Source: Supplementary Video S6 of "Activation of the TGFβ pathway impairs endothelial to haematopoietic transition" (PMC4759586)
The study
The authors differentiate mouse embryonic stem cells in culture to follow the endothelial to haematopoietic transition (EHT), by which endothelial cells give rise to blood progenitors, and test what TGFβ signalling and the transcription factor Sox17 do in it.

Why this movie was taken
It is the plus-doxycycline condition of a Sox17 overexpression test; Video S5 is the matching culture without doxycycline. The cells are Pre-HPC (sorted as VE-Cadherin+ CD41+) from the iSox17 line, in which doxycycline induces Sox17-mCherry. They were plated on gelatin in haemogenic endothelium medium with doxycycline. Single panel, phase contrast, greyscale; no fluorescence is shown, so Sox17-mCherry and the surface markers cannot be seen. The authors use cell shape (flat and adherent, or round and floating) as their readout. Images every 15 min, stated as 48 h in all; the 176 frames would cover about 44 h, so exact start and end are unsure. No clock or scale bar in the frames.

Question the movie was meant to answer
How do the shape and number of the cells, including round cells, change over time when Sox17 is overexpressed?

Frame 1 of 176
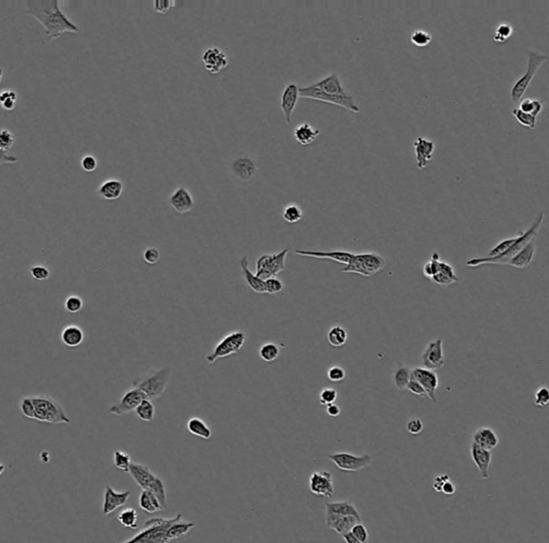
These cells are caught partway between endothelium and blood. Pre-HPCs still carry the endothelial junction protein VE-Cadherin but already display CD41, an early haematopoietic marker. In other work on EHT, Runx1 and its targets Gfi1 and Gfi1b shut down the endothelial programme, so cells lose their adhesions, round up and release as blood progenitors. Sox17, a SoxF factor of arterial and haemogenic endothelium, supports endothelial identity. Forcing its expression with doxycycline asks whether these cells can still finish the transition or stay, or become again, flat and adherent.

At the start the population is sparse and mixed. Some cells have gripped the gelatin and spread into thin spindles or polygons, singly or in groups of two to four that touch, perhaps through VE-Cadherin contacts. Many others are compact and round, thick enough to carry a strong phase halo. Roundness alone does not make them blood: some may simply not have spread since sorting, or be dividing. Several have knobbly or fragmented surfaces, which suggests blebbing and probably death after sorting and plating. Sox17 induction is invisible here and, depending on when doxycycline was added, may have barely begun, so this mixture is best read as the baseline.

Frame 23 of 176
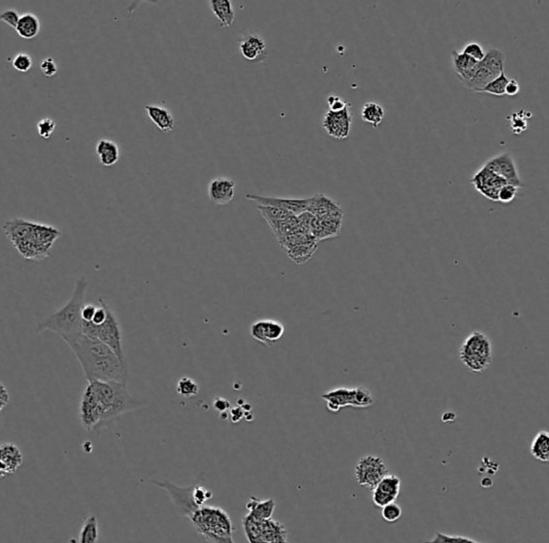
Over about 5.5 h, adherent Pre-HPCs have shifted from loose spindles toward cohesive, endothelial-like islands. Near the centre, migrating spindles met within the first two hours, drew in their long processes and packed into a flat, multicellular sheet. Other cells spread very thinly in a second group. Such gathering needs motility plus cell-cell adhesion, probably involving retained VE-Cadherin. Sox17 may be reinforcing that programme, but plated cells could also do this while recovering from sorting.

Several cells at the central island's lower edge rounded up midway, then began to flatten within 15 min and had rejoined the sheet within about an hour. This points to transient loss of spreading or division rather than completed EHT. Below the island, a large round body twice opened into two or three lobes and packed together again, so it probably holds more than one cell. Small round cells still sit on or against other islands. One knobbly cell has broken into fragments, supporting death, while another stays knobbly but intact. Round cells show no rise in number, although the field moved by about 8% of its width after the first frame, so some cells came and went at its sides.

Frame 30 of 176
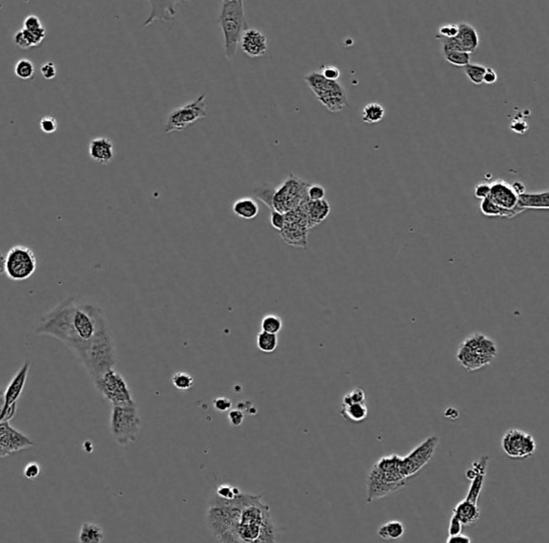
Over these 1.75 h, Pre-HPCs keep switching between flat and round, so neither shape yet marks a settled fate. A flat cell or tight group at the left edge rounds up within 15 min, flattens again after about an hour, then rounds once more. A rough, round cell far right spreads into a tailed fan and retracts. Such reversals suggest cycles of actomyosin contraction and renewed gelatin adhesion rather than completed EHT, though EHT could draw on the same machinery.

The central island compacts, probably as contractility rises with cell-cell contacts retained, and round cells now bulge from its edge. They may be dividing, loosening or starting EHT; none has clearly detached.

Below the island, the large round body that had already opened into lobes pulls out into two equal round cells that stay touching for over an hour. Because more than one lobe was visible before, this may be an existing pair coming apart rather than a new division. Elsewhere, round cells near the lower right spread into an elongated adherent group, so round cells have not clearly taken over. Sox17's contribution cannot be isolated here.

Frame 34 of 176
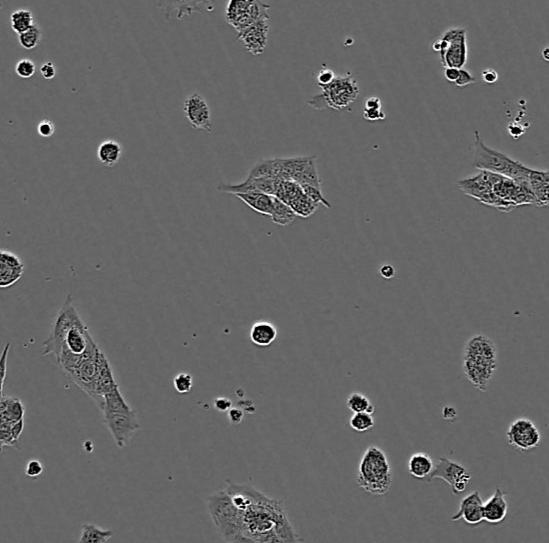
Over this hour, spreading and adhesion win in the Pre-HPC islands. The central island relaxes from its compact, bulging state into a flat sheet with pointed edges. A separate round cell beside it makes contact after about 30 min, then appears to flatten into its lower edge, direct evidence that roundness can be reversible here. The far-right group also spreads from a tight cluster. Contact probably promotes this through cadherin adhesion and Rac-driven protrusion; Sox17 could favour it, but this movie alone cannot show that.

Rounding continues elsewhere: the elongated lower-right group contracts and splits into two rounded cells that stay separate, perhaps by loosening junctions. A small round body newly drifts nearby, of unknown origin, and could be debris.

The two touching round cells below the central island draw into a dumbbell, then into one larger round outline within 30 min. As this body has opened and closed before, the two cells are most likely packing against or over each other; fusion or furrow regression is possible but less likely.

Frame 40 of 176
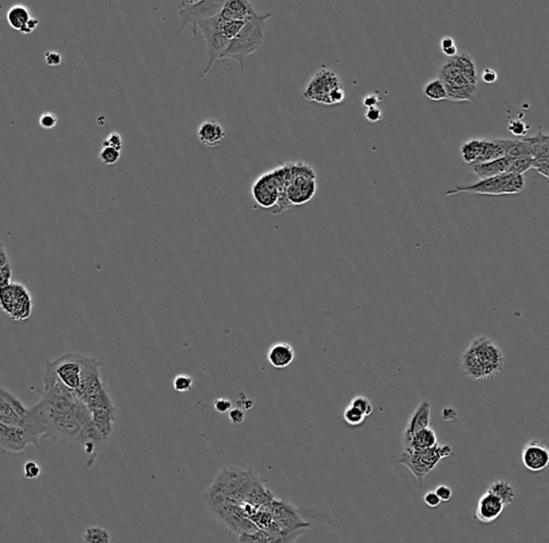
Pre-HPCs keep remodelling in both directions over these 1.5 h, so flattening is no more permanent than rounding. The central island draws in most of its points within 15 min but keeps one cell stretched out at its side for about 45 min; that cell is pulled in by 1 h, briefly sends out a small point, and the island contracts into two thick lobes that stay joined. Its cells probably raise actomyosin tension and weaken gelatin adhesion while keeping cell-cell contacts; none is seen to leave, so this is not completed EHT.

Adhesion gains elsewhere. The lower-left strand broadens and meets the left-edge cells, and the top group sends out thin protrusions. Near the lower right, an oval cell or tight pair flattens within 15 min; a round cell and its blebbing neighbour merge in outline, spread as a spindle, then join it. Blebbing there was therefore compatible with survival.

Round bodies also increase locally: a small one becomes two within an hour, probably by division, though fragmentation is possible. A left-hand round cell turns lobed and knobbly, perhaps dying. The large round body below the island keeps one outline, but having come apart before it probably still hides a second cell.

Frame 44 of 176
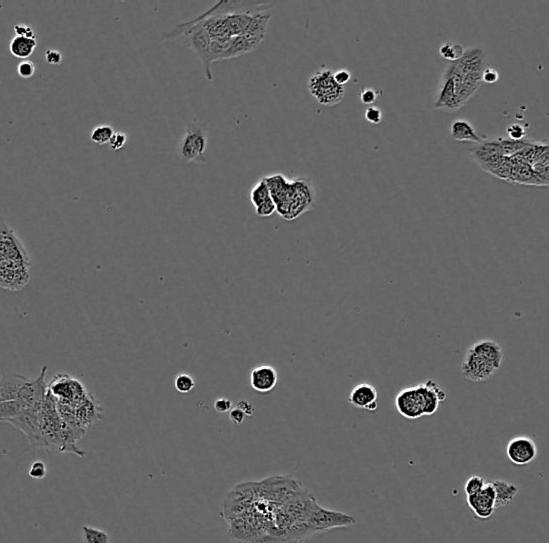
Pre-HPCs still switch shape within an hour, but islands mostly regain adhesion while contraction is confined to particular groups. At the far right, spindles retract, partly round up, then respread within 15 to 30 min into a smooth-edged sheet. One small cell now sits outside it on a thin tail, so it may be loosening, but remains attached. In the upper-right group, a bulging round cell is drawn in and flattens, probably through cadherin contacts and renewed gelatin adhesion.

The lower-right group does the opposite: briefly a flat spindle, it withdraws over about 45 min into a thick, lobed body, probably by actomyosin tension outcompeting adhesion. Knobbly material persists on its edge, so my earlier inference that the blebbing cell survived is less secure. The central island stays contracted and joined.

A lone round cell spreads within 15 min, then shortens again. Small round cells shift and cluster without a clear net rise, so completed EHT is not evident, and Sox17's role needs the untreated comparison.

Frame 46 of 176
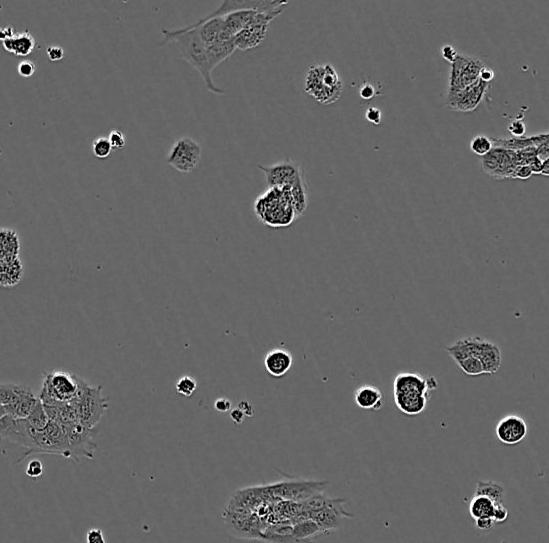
Individual cells within one Pre-HPC island now choose different shapes, so adhesion seems to be set cell by cell even while contacts persist. In the central island, an upper cell bulges out within 15 min, then flattens and sends out a point, and the right flank also thins. The lower-left part stays thick and rounded but joined, probably held under actomyosin tension.

The tailed cell at the far-right group has rounded up against the group's tip, with its tail gone. It is losing gelatin adhesion, as expected early in EHT, yet it has not been released and could still respread. Its group also thickens, with round bulges along its lower edge.

Two lower-right clusters each push out a thin process and withdraw it within 15 min, so rounded cells still probe the substrate. Near the top, a small round body slides from the edge of a rough, spread cell back to within its outline. It had lain within that outline two hours earlier and then moved round the margin, so it is probably carried on top rather than engulfed. The upper-left round cell becomes irregular and knobbly, perhaps dying.

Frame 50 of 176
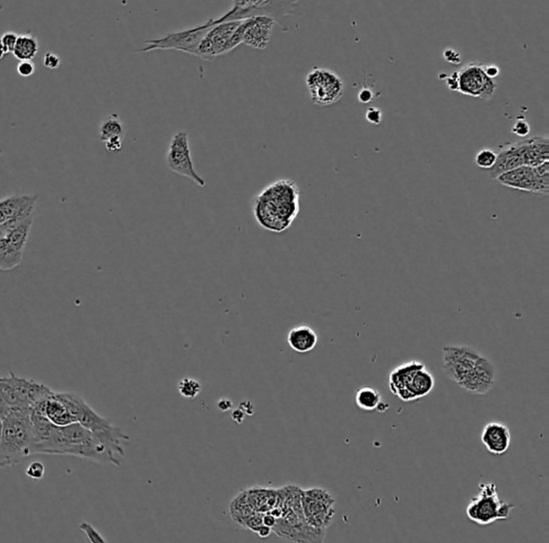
Contraction takes over several Pre-HPC islands, but it draws cells together rather than releasing them. The central island loses its spread upper cell within 15 min, leaving a fine trailing strand, then compacts into one rounded mass. Retained junctions probably transmit actomyosin tension through the group as gelatin adhesion gives way. The upper-right sheet rounds up similarly, and the bottom sheet contracts late. The lower-right pair narrows at its middle, then packs together again, so that constriction is not evidence of completed division.

Adhesion is regained elsewhere. The lower-left sheet's bulging cell flattens into its neighbours, the left-edge group spreads, and a compact single cell left of the central island extends a tail within 15 min. The far-right tip cell stretches out and rounds again without leaving.

Two isolated round cells shift in different directions, suggesting weak attachment or amoeboid crawling, possible blood-like behaviour but not proof of EHT. Round single cells show no clear net rise.

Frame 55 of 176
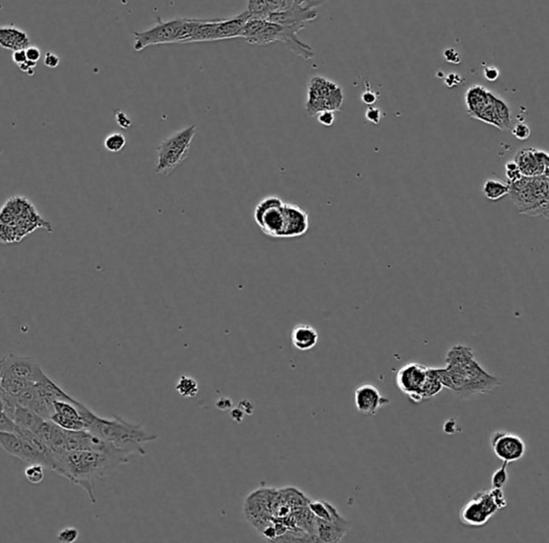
Pre-HPCs are testing contacts as well as shape, and rounded cells largely stay attached to partners. The central mass resolves into at least two overlapping round cells, probably because cortical tension overcomes cell-cell adhesion, but none leaves. At the lower right, a flat group meets the rounded pair within 45 min and stays joined to it. Below, a thin cell or process bridges a lobed cluster to a separate round cell within 30 min and persists.

Spreading continues in the lower-left sheet, while the left-edge and far-right groups contract. The far-right tip cell twice stretches and rounds without leaving. A lone cell left of centre loses its tail, then elongates in a new direction, suggesting repolarisation.

Near the upper centre, the small round body carried by a rough cell reaches its edge again within 45 min and stays there as the cell respreads. This is a passenger shifting place, not a blood-like cell budding off, and it could be dying material.

The large round body below the island becomes a dumbbell again, then compacts, as expected of cells packed closely together.

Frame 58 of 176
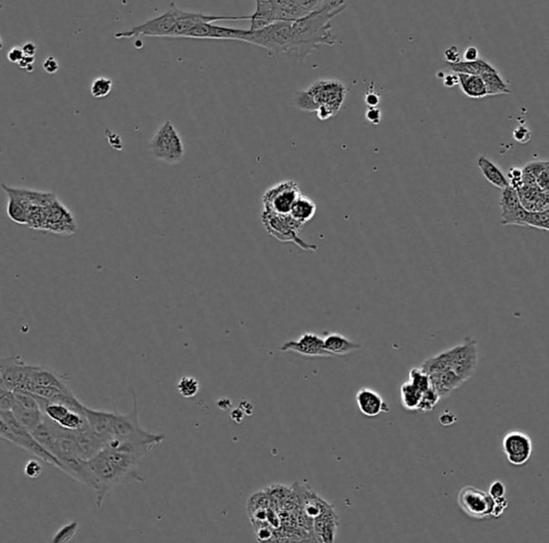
Spreading regains ground over these 45 min, and clustered Pre-HPCs reveal themselves as separate cells. The large round body below the central island opens into two, then three rounded lobes within 30 min, then flattens into a spindle holding two clear cell bodies. Its repeated dumbbell phases therefore came from at least two tightly packed cells; the third lobe could be another cell, a bleb or a fragment. In the central mass, a thin cell spreads and extends a tail while two round cells stay against or over it, so adhesion returns cell by cell.

The upper-right group rounds within 15 min, then respreads by 45 min, and the left-edge and far-right groups also flatten. Inside the lower-left sheet, one compact cell gives way to two adjacent ovals, probably daughters retained in the sheet.

Release-like change is limited: the lower-right bridge breaks, leaving a smooth round cell separate, while the rounded part of the neighbouring group turns lobed, perhaps dying. Neither establishes EHT.

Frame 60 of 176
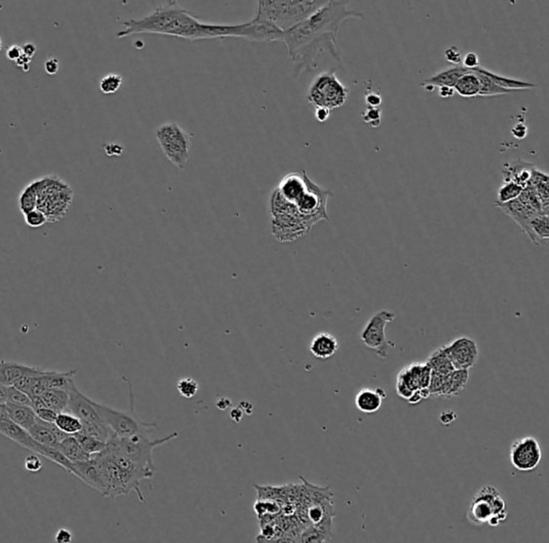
The pair below the central island breaks its last contact and its two Pre-HPCs take opposite shapes. One retracts its process and rounds within 15 min while still touching its partner; by 30 min it stands alone with a rough surface, as the partner flattens and crawls away as a crescent. Probably the crawling cell's traction parted a junction already weakened by its neighbour's contraction. This is the clearest separation of a round cell from an adherent partner so far, but mitotic or transient rounding could look the same, so EHT is unproven. Only two cells emerge, so the third lobe seen before was probably a bleb or fragment.

Adhesion strengthens under the central island, which sends out a pointed, thin margin while two round cells stay on it. The upper-right group stretches into a spindle, whereas the left-edge and upper-centre groups contract. In the lower-left sheet, one of the adjacent ovals looks flatter, consistent with a daughter respreading.

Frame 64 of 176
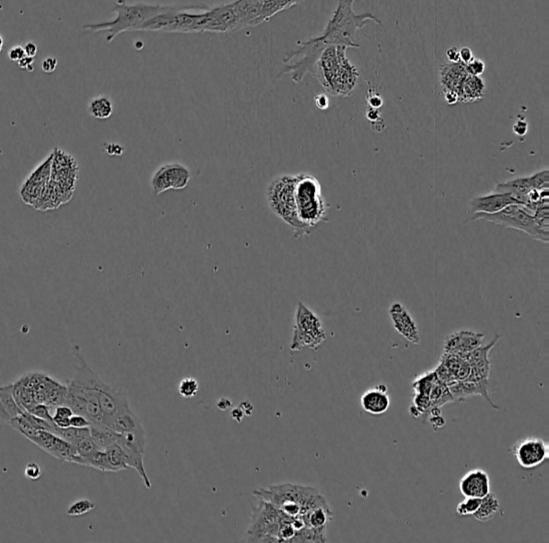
The Pre-HPC that had just parted from its partner below the central island spreads again, so its rounding was reversible and not a completed EHT. It stays compact, with brief spiky probing, for about 45 min, then flattens into a polygon in the last 15, probably as new gelatin adhesions hold its protrusions. Its crawling partner rounds midway and respreads as a spindle. A small round cell near the lower-left sheet also becomes a spindle within 15 min and stays elongated.

Contacts are remade as well as broken. The top strand parts within about 30 min; its right-hand cell then branches toward the upper-centre group, which flattens and moves off, leaving its small round body behind, still of uncertain fate. Far-right and lower-right groups spread, while the upper-right and central groups contract; the central group's two round cells now form one elongated, two-lobed body.

In the lower-left sheet a round cell appears to become two, probably by division.

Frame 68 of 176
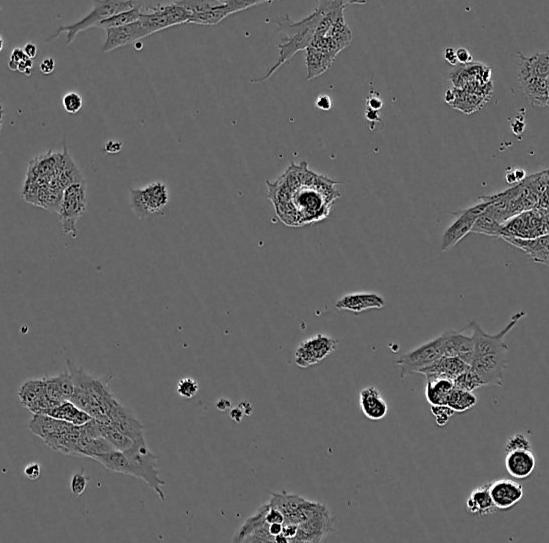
Spreading regains ground in several Pre-HPC islands, while the cells most likely to look released keep reversing. The central island extends a broad, spiky margin in the last 15 min as a round, thick body stays on top. The lower-right group thins into a wide sheet and anchors a long process, probably through Rac-driven protrusion and new gelatin adhesions. A cell inside it rounds, then flattens within 15 min, whereas cells at its lower edge become round and bulging but remain attached.

Below the central island, the newly flattened polygon and its crawling partner both round within 15 min. The partner respreads as a spindle, and the other becomes oval, so neither has committed.

The lower-left sheet loses contact with its left-edge neighbour. Its paired round cells pack end to end into one compact, elongated, still thick body, so they have not respread. The knobbly cluster on the far-right group is left outside its edge, more probably extruded dying material than blood-like cells. Two round cells near the lower right gain rough caps, suggesting polarised blebbing; amoeboid behaviour or early death could explain it.

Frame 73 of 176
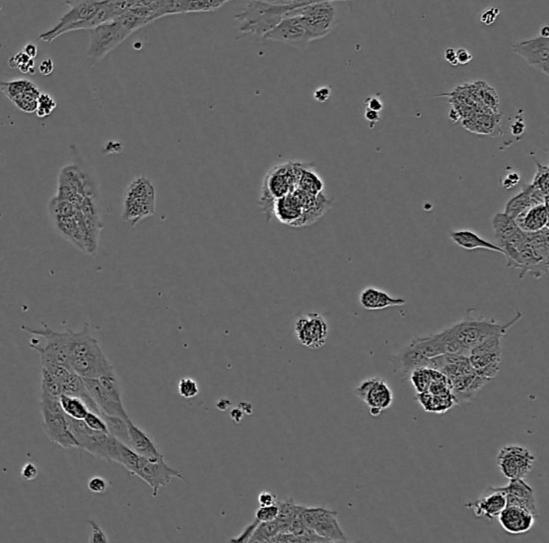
A Pre-HPC leaves an island by crawling rather than by rounding up. The far-right group's leading cell stretches into a spindle over about an hour, then moves clear while its trailing tail barely reaches the group, whose edge has drawn back. Probably its traction, plus the group's contraction, outpulls the junction; it leaves still adherent, unlike the release expected in EHT.

The central island withdraws its broad margin within 15 to 30 min and becomes several rounded lobes on a thin skirt, still joined. The lower-right group instead keeps its flat, cohesive sheet while its lower-edge cells pack together and separate into lobes, again without leaving. The former pair below the centre keeps switching; one now extends a tail.

In the lower-left sheet, the compact elongated body opens into two end-to-end cells. As two cells had packed into it earlier, this is probably the same pair separating rather than a new division.

The rough caps near the lower right now look like separate cells or bodies, so polarised blebbing was probably wrong; one smooth partner apparently flattens into a bridge between neighbours.

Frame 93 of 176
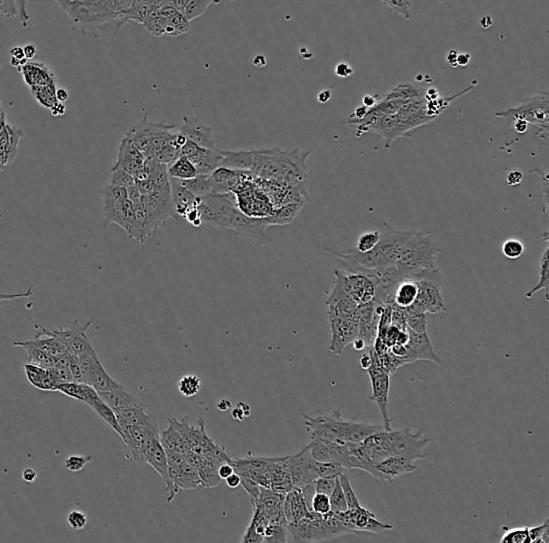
Adhesion and cohesion now dominate: over these 5 h, separate Pre-HPC islands join into a few broad sheets. The left-edge group takes in its oval neighbour, then meets the central island after about 4 h. The lower-left strand reaches the bottom group, and both cells of the former pair join the lower-right sheet, one within about 1 h and the other, after flattening and pairing with a round cell, near the end. Crawling probably brings edges together and cadherin junctions hold them.

Two cells do leave and round up alone. A small spindle pulls out of the central island, is free within 45 min and rounds in the next 15; it stays round for about 3.5 h, then touches the lower-right sheet. The cell that crawled from the far-right group rounds up within about 1.75 h and stays smooth for over 3 h. Both resemble EHT in shape, but they barely move, so floating release is not shown.

Round, thick cells persist on the sheets, and small bodies among them may be dying fragments. Round cells do not increase (roughly 15 strongly phase-bright ones), whereas about 100 are present in the matching no-doxycycline movie. Forced Sox17 could explain the shortage; flat islands alone do not, since they form there too.

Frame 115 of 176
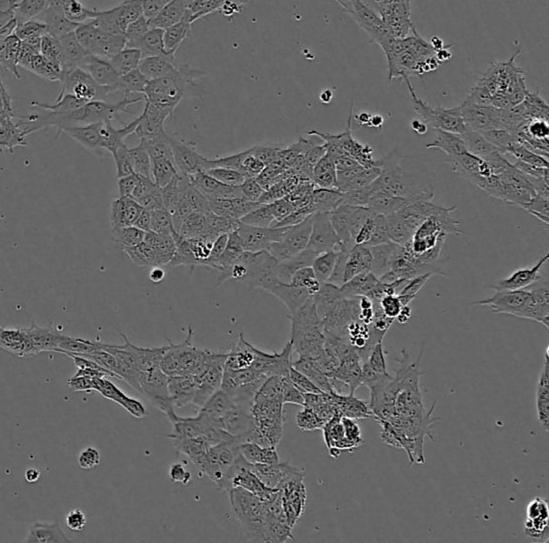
Forced-Sox17 Pre-HPCs now build a broad, connected endothelial-like sheet: over 5.5 h the adherent islands link up, fill with closely packed, polygonal cells, and grow from about two fifths to over half of the field. A narrow tail to the lower sheet broadens into a multicellular bridge; the upper-left sheet reaches the central island after about 3.75 h, and the central and right-hand islands fuse soon after. Crawling, division and probably cadherin junctions together explain this; cells entering the field also add to the number. Not every link holds: a strand stretched from the central island to the upper-right group parts after about 4 h, probably under tension.

Both cells that had rounded alone respread. The one from the central island flattens into the right-hand sheet's rim within 30 min; the one from the far-right group stays round for about another hour, then spreads as a spindle beside flat neighbours by 2 h. Prolonged rounding was therefore reversible, not completed EHT.

The thick mass in the central island flattens, while spindles in the lower sheet contract into a rounded clump within the last hour, still attached. Knobbly clusters are probably dying. Strongly phase-bright round cells fall to about 8, against about 156 in the no-doxycycline movie, as expected if Sox17 holds back release.

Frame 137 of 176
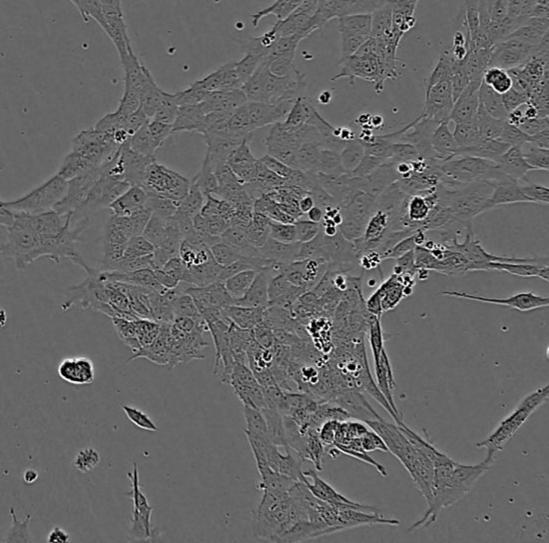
Cohesion wins over 5.5 h: the Pre-HPC islands become one broad endothelial-like layer covering about two thirds of the field. The central and lower sheets close their gap within about 1 h, as the central and upper-right groups also join. Crawling and spreading probably close the gaps, with cadherin contacts holding the cells together. Tension still shapes the edge: the upper-left sheet narrows into cords around cell-free spaces, and right-margin cells draw into aligned spindles and a thick cluster.

The lower-left strand and neighbouring spindles lose their sheet. Some gather into a thick clump, isolated by about 3.75 h and rounded by the end; one spindle separates but stays elongated. Clump contraction probably broke weak junctions, but group detachment without visible floating is not proof of EHT. Conversely, a rough round cell beside the lower sheet spreads into a spindle by about 2.75 h and remains so, showing it was viable.

Knobbly clusters on the sheet persist and locally multiply, probably dying cells. Strongly phase-bright round cells stay near their lowest number, about 7, whereas the no-doxycycline movie holds about 160 at this time, many scattered in the open spaces. That fits Sox17 blocking the round, loosely attached outcome.

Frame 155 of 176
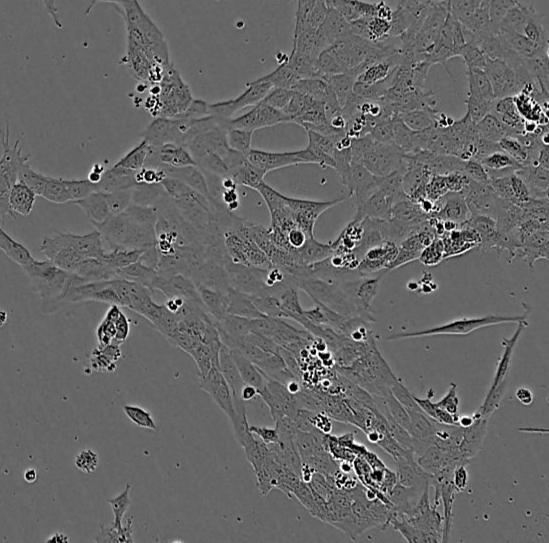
Tension now remodels the Pre-HPC layer without dissolving it. Over these 4.5 h, cells in the lower sheet elongate side by side along a smoother free margin, while rounded gaps widen in the upper centre, mostly after 2 h, until thin cell cords bridge them. Actomyosin pull is probably carried through retained cadherin junctions faster than spreading can refill the spaces. This network resembles endothelial cord formation, but shape alone cannot prove identity.

The isolated clump stays rounded or lobed for about 3 h, then partly spreads into a pointed shape with a knobbly lower part: its rounding was at least partly reversible, though some cells may be dying. Spindles along the lower sheet's right edge shorten and bunch, then re-extend, and a lone spindle shortens before stretching out again.

A retreating sheet edge leaves one knobbly cluster behind, consistent with dead material. Bright round bodies begin to rise, from about 7 to 18, mostly within clumps and knobbly clusters on the sheet, so dying material probably explains much of it. A single round cell also appears near the right margin, origin unclear; isolated round cells remain scarce, consistent with Sox17 supporting adhesion.

